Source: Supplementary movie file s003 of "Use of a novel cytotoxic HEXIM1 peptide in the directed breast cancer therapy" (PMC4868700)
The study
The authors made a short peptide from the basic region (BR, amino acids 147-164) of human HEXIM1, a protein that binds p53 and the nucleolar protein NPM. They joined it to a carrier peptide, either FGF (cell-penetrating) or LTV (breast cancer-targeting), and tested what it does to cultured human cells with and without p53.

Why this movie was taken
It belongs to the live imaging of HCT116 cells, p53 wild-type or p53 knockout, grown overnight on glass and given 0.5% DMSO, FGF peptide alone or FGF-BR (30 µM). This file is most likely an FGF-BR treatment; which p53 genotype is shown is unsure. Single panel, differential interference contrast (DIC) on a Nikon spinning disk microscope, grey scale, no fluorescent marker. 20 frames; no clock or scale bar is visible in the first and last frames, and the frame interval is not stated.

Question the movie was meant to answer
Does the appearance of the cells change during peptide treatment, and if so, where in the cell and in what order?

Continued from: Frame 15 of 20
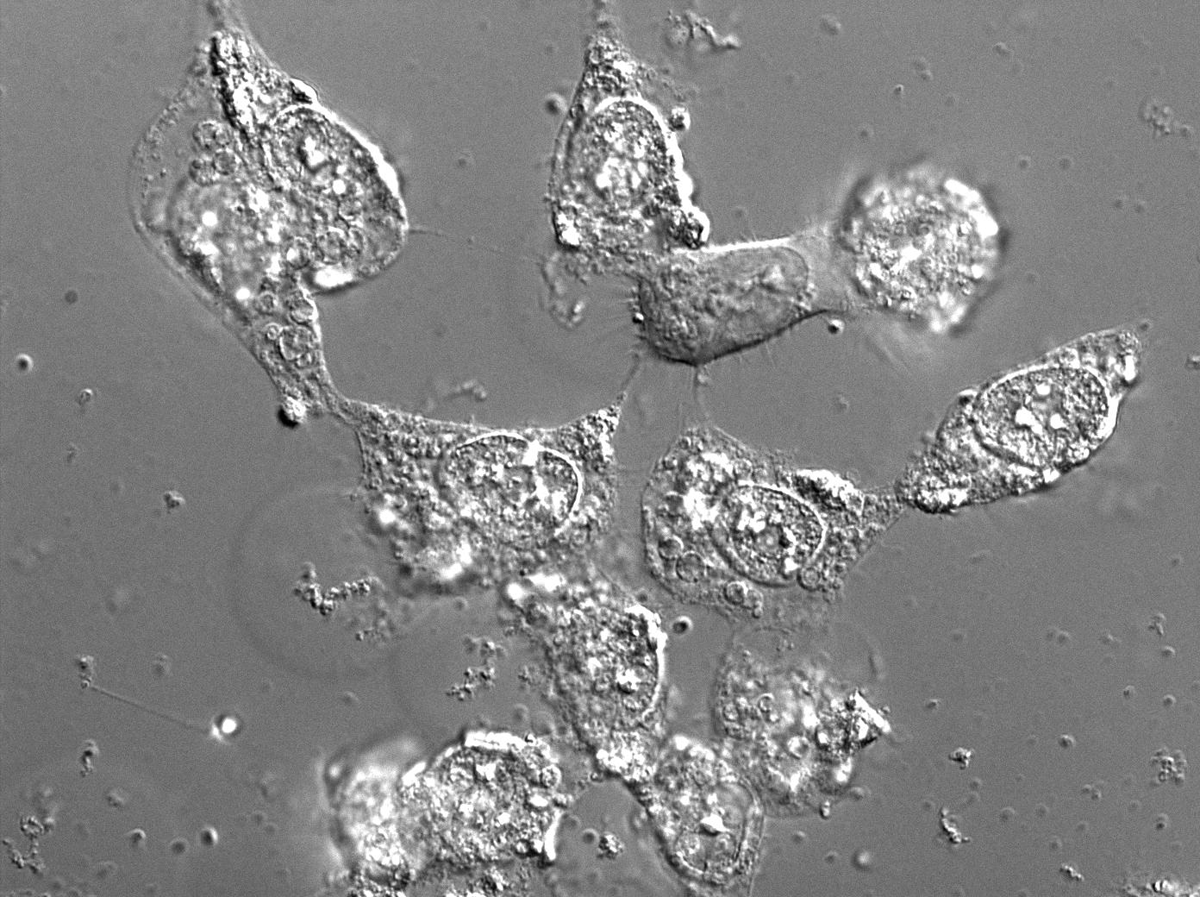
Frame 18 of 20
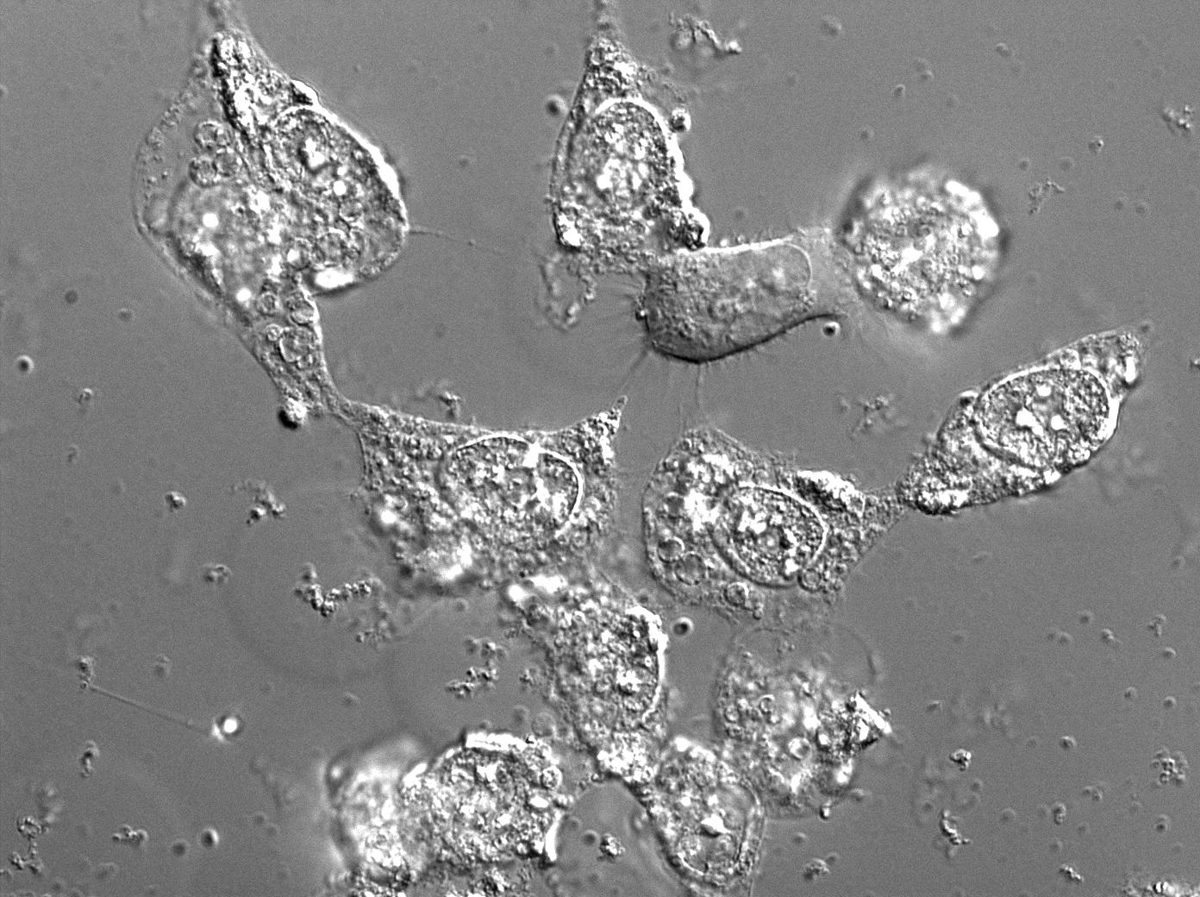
The flat cell beside the sphere is still contracting, but only slightly now. Its left margin draws in a little further, while its lower edge is held at a blunt corner by the tether to the right central cell. More and longer retraction fibres span the gap it leaves, and its bridge to the left central cell is reduced to a few fine strands. Membrane tethers are probably holding at old adhesions while the cortex pulls away. Granules crowd its left cytoplasm and the first rounded, vesicle-like outlines lie below the nucleolus, while the nucleus at the opposite end shows a smooth envelope, fine-textured interior and persistent nucleolus, unlike its neighbours' coarse nuclei. It is injured but has probably kept its main permeability barrier; why it resists is unknown.

The other HCT116 cells keep their shape and coarse, unfragmented nuclei, and the residual blebs are almost invisible, so their response looks complete. Several clumps arrive in cell-free areas, one blurred at first and then sharp as it reaches the focal plane, which directly supports settling from the medium.

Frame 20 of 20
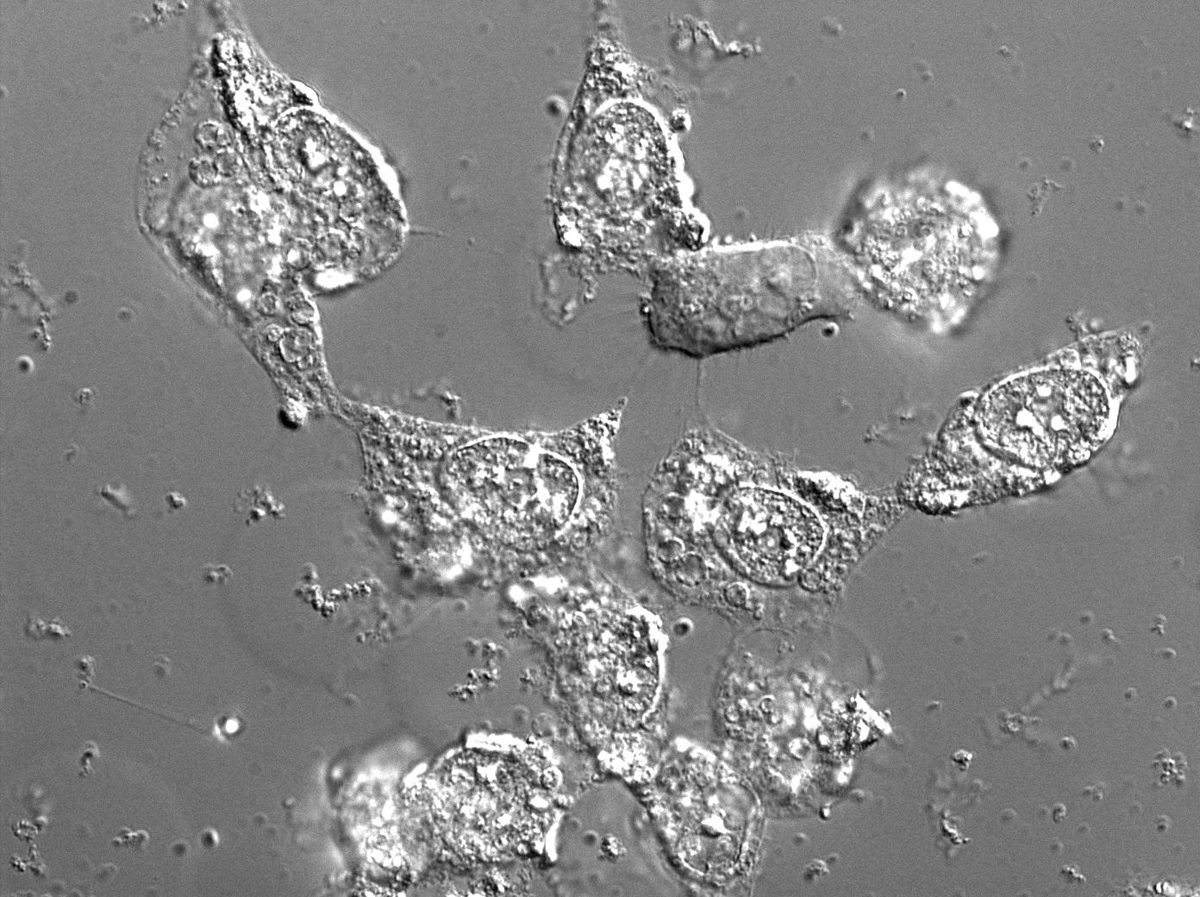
The flat cell beside the sphere is still contracting, but its interior now shows clearer injury. Its left end draws in slightly, its lower edge stays pulled into a corner by the tether to the right central cell, now its clearest remaining link, and rounded, vesicle-like outlines become more numerous and distinct across its previously smoother body, blurring the nucleolus. These are probably swelling mitochondria, ER or endosomes, the cytoplasmic stage its neighbours passed through earlier. Its nuclear envelope and shaded relief persist without a large bleb, so its final loss of cytosol is not seen.

The other HCT116 cells stay fixed. More clumps arrive, though one above the right central cell defocuses and partly disappears, so not all stick.

Overall, in most attached cells cytoplasmic granulation comes first, with surface blebbing at the same time or just after, then nucleolar compaction, apparent cytosol loss and nuclear coarsening, without nuclear fragmentation. That favours lytic membrane failure. The paper's other movie shows neither death nor clumps, so light and handling alone are unlikely causes, but its treatment is unlabelled and peptide specificity still needs identified controls.

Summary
HCT116 cells survive by keeping an intact plasma membrane, pumping ions to control volume and coupling membrane to the actin cortex. Here these controls appear to fail in sequence. The frame interval is unknown, so times are frame numbers.

In frames 1-2 the attached cells are spread and connected, with thread-like mitochondria and smooth nuclei, but a rounded body on the lower spindle-shaped cell loses its refractile rim by frame 2; the newcomer sphere follows by frame 3. By frame 3 the threads in many spread cells have become granules and vesicles, and the upper cell blebs. By frame 4 injury reaches nearly every cell, nucleoli look more compact and large clear blebs inflate, probably as water enters through leaky membranes. Through frames 6-9 the blebs widen and fade, suggesting cytosol loss, and nuclei coarsen but do not fragment. After frame 9 most cells are fixed in form, probably dead.

The flat cell beside the sphere instead contracts through frame 20, keeping its nuclear outline and relief while its cytoplasm becomes more vesicular. Clumps are few at frames 5-6 and accumulate strongly from about frame 9, some settling from the medium. Lytic membrane failure fits best, but leakage was not measured.

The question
Yes, appearance changes greatly. In the spread cells the first widespread change is cytoplasmic: mitochondrial threads become granules and vesicles, with blebbing starting at the surface (frame 3). Large blebs, failing contacts and compact nucleoli follow (frame 4), then coarse nuclei, from frame 5 in the right spindle-shaped cell and frame 6 in the right central cell, with apparent cytosol loss (frames 6-9). No nucleus fragments.

The movie answers "where and in what order" fairly clearly, though frame spacing cannot separate cytoplasmic from membrane onset: an invisible membrane leak could come first. It only partly answers the treatment question. In the paper's other movie, same format and 20 frames, the cells stay spread and motile, with thread-like mitochondria and lobed nucleoli; light or handling alone is therefore an unlikely cause, but that movie's treatment is unlabelled. A later paper on this basic region reports mitochondrial depolarisation, nucleolar disorganisation and death within minutes, independent of p53 status [PMC6376162]. That matches what is seen, but cannot show that this movie is FGF-BR or which genotype it shows.

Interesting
1. The flat cell outlasts its neighbours, still contracting at frame 20, whereas the two rounded cells fail earliest. The flat cell may take up less peptide, repair its membrane better or be partly shielded by the sphere. Its delay is clear; the cause is a guess, and the rounded cells may already have been dying. Labelled peptide, propidium iodide and a calcium reporter, followed across many cells, would test this.

2. Clumps collect on open glass mostly after the cells have blebbed, and none build up in the other movie. They could be leaked protein or RNA complexed with basic peptide, or peptide aggregating alone. Settling is well supported; composition is unknown. Cell-free peptide medium, labelled peptide, RNA dye and RNase treatment would separate these.

3. The right central nucleus loses about half its projected area between frames 2 and 9, most of it by frame 5, before its interior turns coarse, and then stays nearly stable. Shrinkage therefore starts while the nucleus is still smooth, so part of it may be a flattened nucleus rounding as its cell stops spreading, with chromatin compaction following. Three-dimensional imaging with a DNA dye, a nuclear-envelope marker and tagged NPM would separate these and test the nucleolar change; caspase inhibition would test apoptosis.

